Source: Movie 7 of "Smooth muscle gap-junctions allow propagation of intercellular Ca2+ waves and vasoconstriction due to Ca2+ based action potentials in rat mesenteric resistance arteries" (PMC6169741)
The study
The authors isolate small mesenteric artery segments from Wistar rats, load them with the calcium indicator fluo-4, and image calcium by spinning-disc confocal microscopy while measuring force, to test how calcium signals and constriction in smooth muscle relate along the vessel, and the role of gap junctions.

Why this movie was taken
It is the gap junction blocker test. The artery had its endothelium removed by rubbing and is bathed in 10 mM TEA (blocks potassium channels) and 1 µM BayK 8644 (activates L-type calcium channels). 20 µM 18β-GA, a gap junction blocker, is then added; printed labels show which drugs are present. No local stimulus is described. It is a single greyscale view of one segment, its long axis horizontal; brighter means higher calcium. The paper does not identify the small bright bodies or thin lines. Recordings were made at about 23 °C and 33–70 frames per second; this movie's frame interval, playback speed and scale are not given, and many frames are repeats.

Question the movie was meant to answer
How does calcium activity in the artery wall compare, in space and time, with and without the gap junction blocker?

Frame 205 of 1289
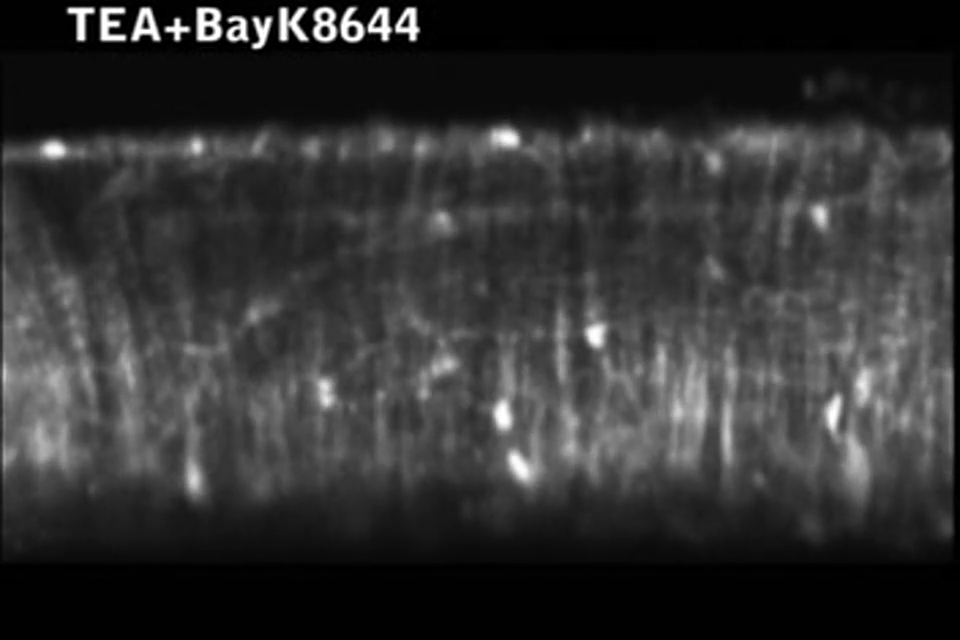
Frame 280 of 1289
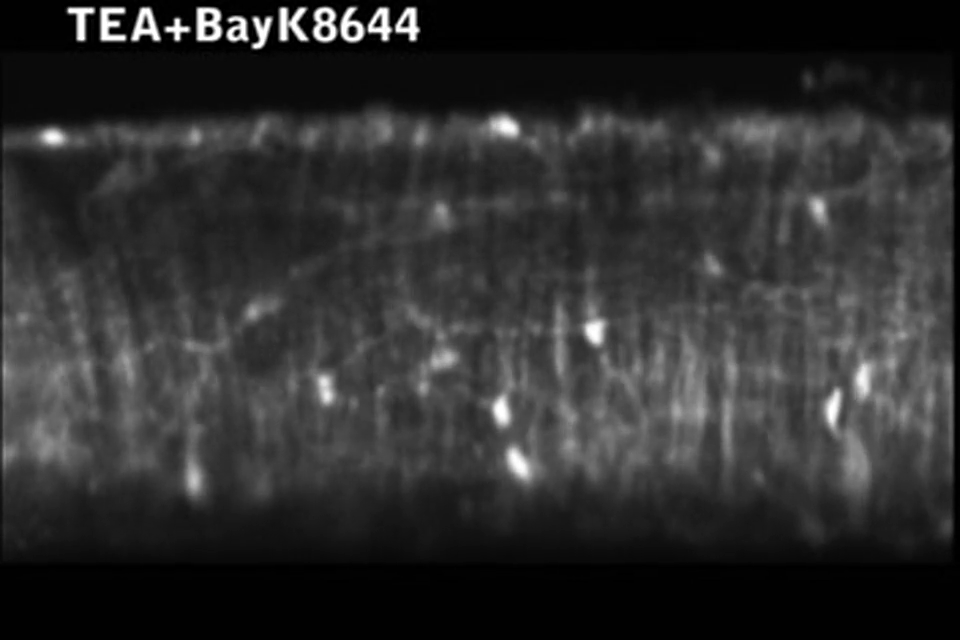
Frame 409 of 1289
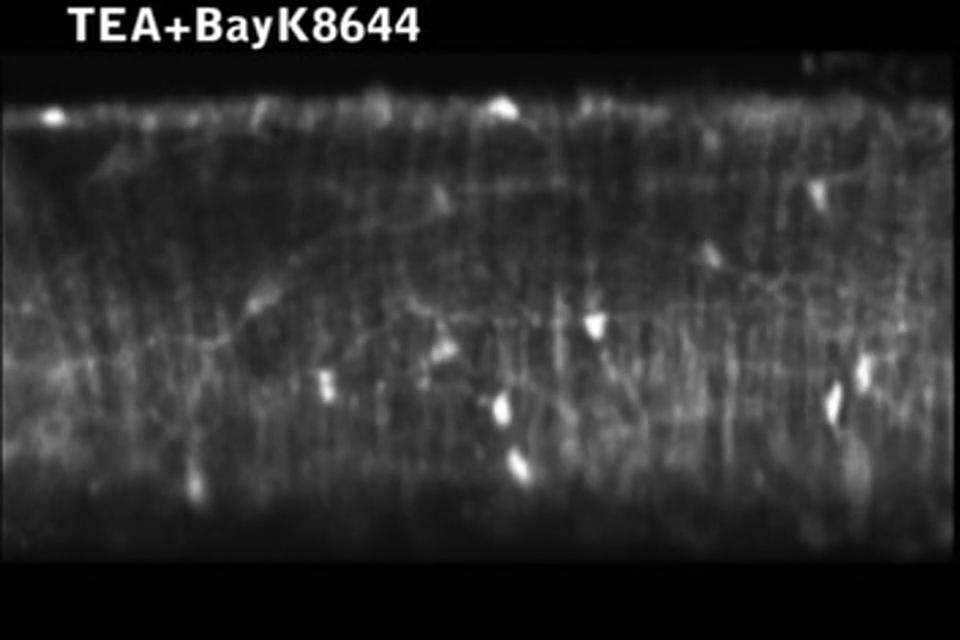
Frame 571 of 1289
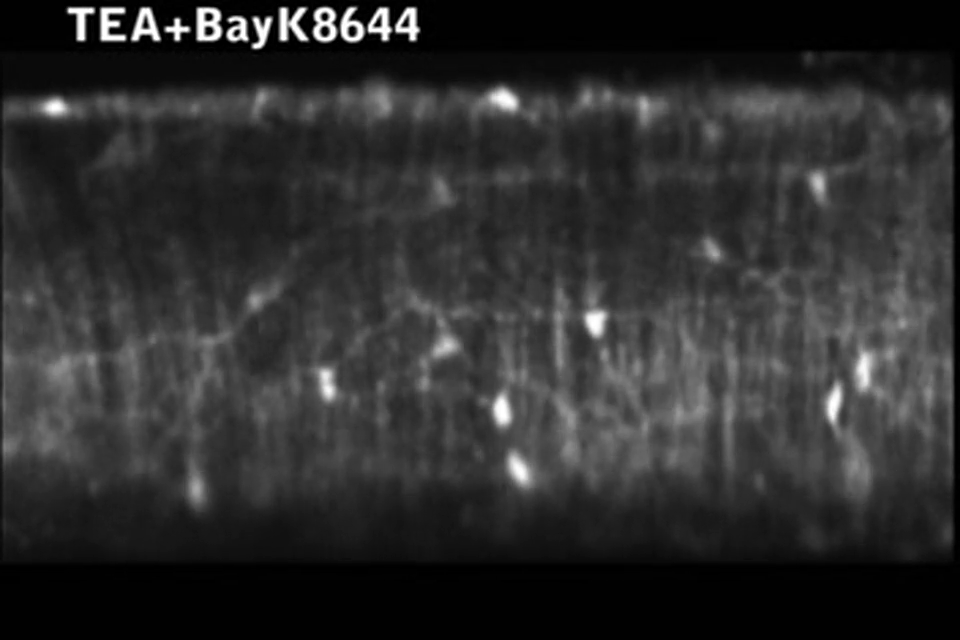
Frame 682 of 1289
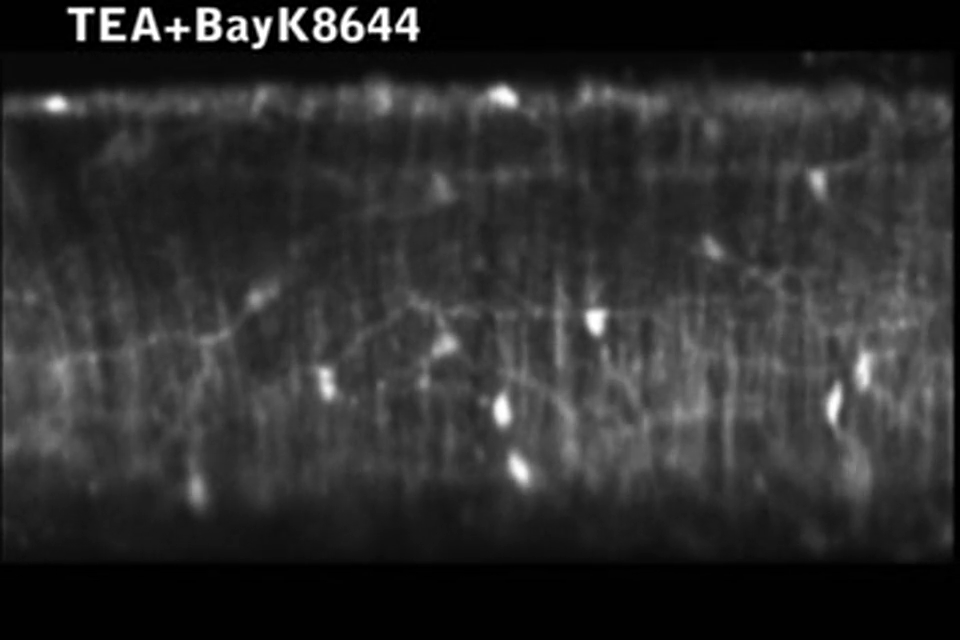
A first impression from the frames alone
Blocking gap junctions appears to release local firing, so coupling may suppress single cells as well as synchronise them. Seen: after the burst and before the blocker, no abrupt local spike is apparent for several hundred frames; the one exception is a slow rise in one wall spot. In 18β-GA, some cell or small group is active in nearly every sampled frame. Loss of synchrony alone would only scatter the same events in time. Inference: in the coupled sheet, quiet neighbours act as an electrical sink that holds excitable cells below threshold, so uncoupling unmasks them. A coupled, well-polarised sheet would then be silent or fire all together. Alternatives are depolarisation by 18β-GA itself, longer exposure to BayK 8644 and TEA across the cut, or a long interval between bursts that one example cannot define.

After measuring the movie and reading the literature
Scattered local firing after gap junction block
With a gap junction blocker, an artery that had fired as one sheet and then gone quiet shows scattered local calcium spikes, but only one end of the segment fires more often than before, so the claim that coupling holds cells silent is untested and does not fit most of the wall.

The tests that would show suppression (membrane potential under blocker, a time control, an inactive analogue, a connexin-specific block, more arteries) cannot be run here. The one that can, spikes per strip of wall, came out against it in most of the segment.

The movie shows one artery whose muscle cells first fire together and, with a gap junction blocker, fire apart. The first reader saw a quiet stretch before the blocker and constant local activity in it, and proposed that coupling suppresses single cells.

The observation holds. I aligned the frames, split the wall into 76 strips in two bands, and counted abrupt rises of at least 10% of each strip's own wave. The quiet stretch had none. The method found the wave in every strip and recovered 258 of 264 blocker events pasted into the quiet stretch. Under 18β-GA there were 146 and 138 strip-events.

The reasoning is weaker. Before the blocker every strip fired once, in the wave, in 684 frames. With it, the median strip fired once in 604, and 25 to 29 of 76 never did. Outside the right third, 40 to 41 of 48 strips fired once or not at all. Scattering the same events in time is enough for them. By the second half of the blocker clip that part was almost silent.

The excess is local: 21 to 24 of 28 right-end strips fired twice or more. It is made of small rises, falling to 16, 5 and 1 of 28 at 20, 30 and 50% of a wave in the low band. Fig. 7 agrees: the right end stays active throughout the drug, the left end makes about one group spike per 40 s, near the earlier wave rate (by eye). Against my reading, the line scan shows many rows firing repeatedly early in the drug.

The quiet stretch proves little. I infer it lasts under a minute, while waves in Fig. 7C are up to 110 s apart. The coupled sheet is also not free of local activity: the wave starts as a patch at frame 19.

Whether the right-end excess reflects a lost electrical sink, a direct drug action or a damaged end is untested. Force rises during the drug but the left-end calcium baseline does not, and 18βGA is said to block calcium current in these cells.

The source paper reports and plots the asynchronous firing and concludes that spread, not generation, is blocked. It does not count spikes per cell. The sink idea exists in a smooth muscle model, and lymphatics lacking connexin45 show more pacemaker sites and higher overall frequency. What is left as new is a count in one artery.

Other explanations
1. Coupling as an electrical sink that holds excitable cells below threshold: about 20% as a contributor to the right-end and early excess. For: the excess is real, follows the drug and fades with washout; a smooth muscle model gives lower frequency with stronger coupling (PMC8517141). Against: 40-41 of 48 strips elsewhere show no excess; 25-29 of 76 never fire; full-size spikes (50% of a wave) are repeated in only 1/28 right-end strips; the coupled sheet does have local activity (wave starts in a patch at frame 19; slow calcium foot before a wave in Fig. 7C). Mechanism untested.
2. 18β-GA exciting cells directly: about 25% as a contributor. For: force baseline rises throughout and Region 2 calcium stays raised (Fig. 7C). Against: Region 1 baseline returns to F/F0 about 1 under drug; PMC9328419, citing Matchkov 2004, says 30 µM 18βGA blocks calcium currents in rat small mesenteric artery muscle, the opposite direction.
3. Local damage, stretch or partial coupling at the right end: possible, not testable. For: the same end stays active in Fig. 7B-C and makes extra local spikes as waves return.
4. Time in BayK/TEA: about 5%. Against: after the drug bar ends, waves return and local firing mostly ceases.
5. Splice, gain or focus artefact: excluded as the cause of the events (local steps with calcium-like decay; none in the control stretch).

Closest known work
NEAREST: PMC6169741 (source, opened): same recording; reports the asynchronous spikes and the 'cannot spread' reading; does not count spikes per cell. Left as new here: only that count, in one artery (excess in 21-24 of 28 right-end strips, small rises; 7-8 of 48 elsewhere).
PMC7600536 (opened): mouse lymphatics lacking muscle connexin45 have more pacemaker sites, no dominant one and a higher overall contraction frequency. Same pattern by genetic uncoupling; different vessel, contraction not calcium, frequency not per cell.
PMC8517141 (opened): smooth muscle model, frequency falls from 56 to 38 spikes/s as coupling rises from 5 to 500 nS. Same principle; simulation only.
PMC5040430 (opened): islets, inexcitable cells suppress the coupled whole and lower coupling restores activity. Same principle, other tissue.
PMC9328419 (opened): 18βGA off-target effects in mesenteric endothelium; cites block of muscle calcium current.
PMC7418934 (opened, one passage matched): spikes in rat mesenteric arteries; no blocker test found there.

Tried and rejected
Edge-following kymograph drifted at frames 664-684, replaced by image registration. Top wall band dropped because registration pads it with blank rows. A search for the reported slow riser found only fixed bright bodies regaining brightness. Finer ROIs raise false events in the control stretch (678 at 10% for 2x8 px, n=2273), so the strip counts are used. Local-step counts in the other movies were confounded by wave fronts and clip changes, so only the kymographs were used. Fig. 7 could not be loaded for digitising; its intervals are by eye.

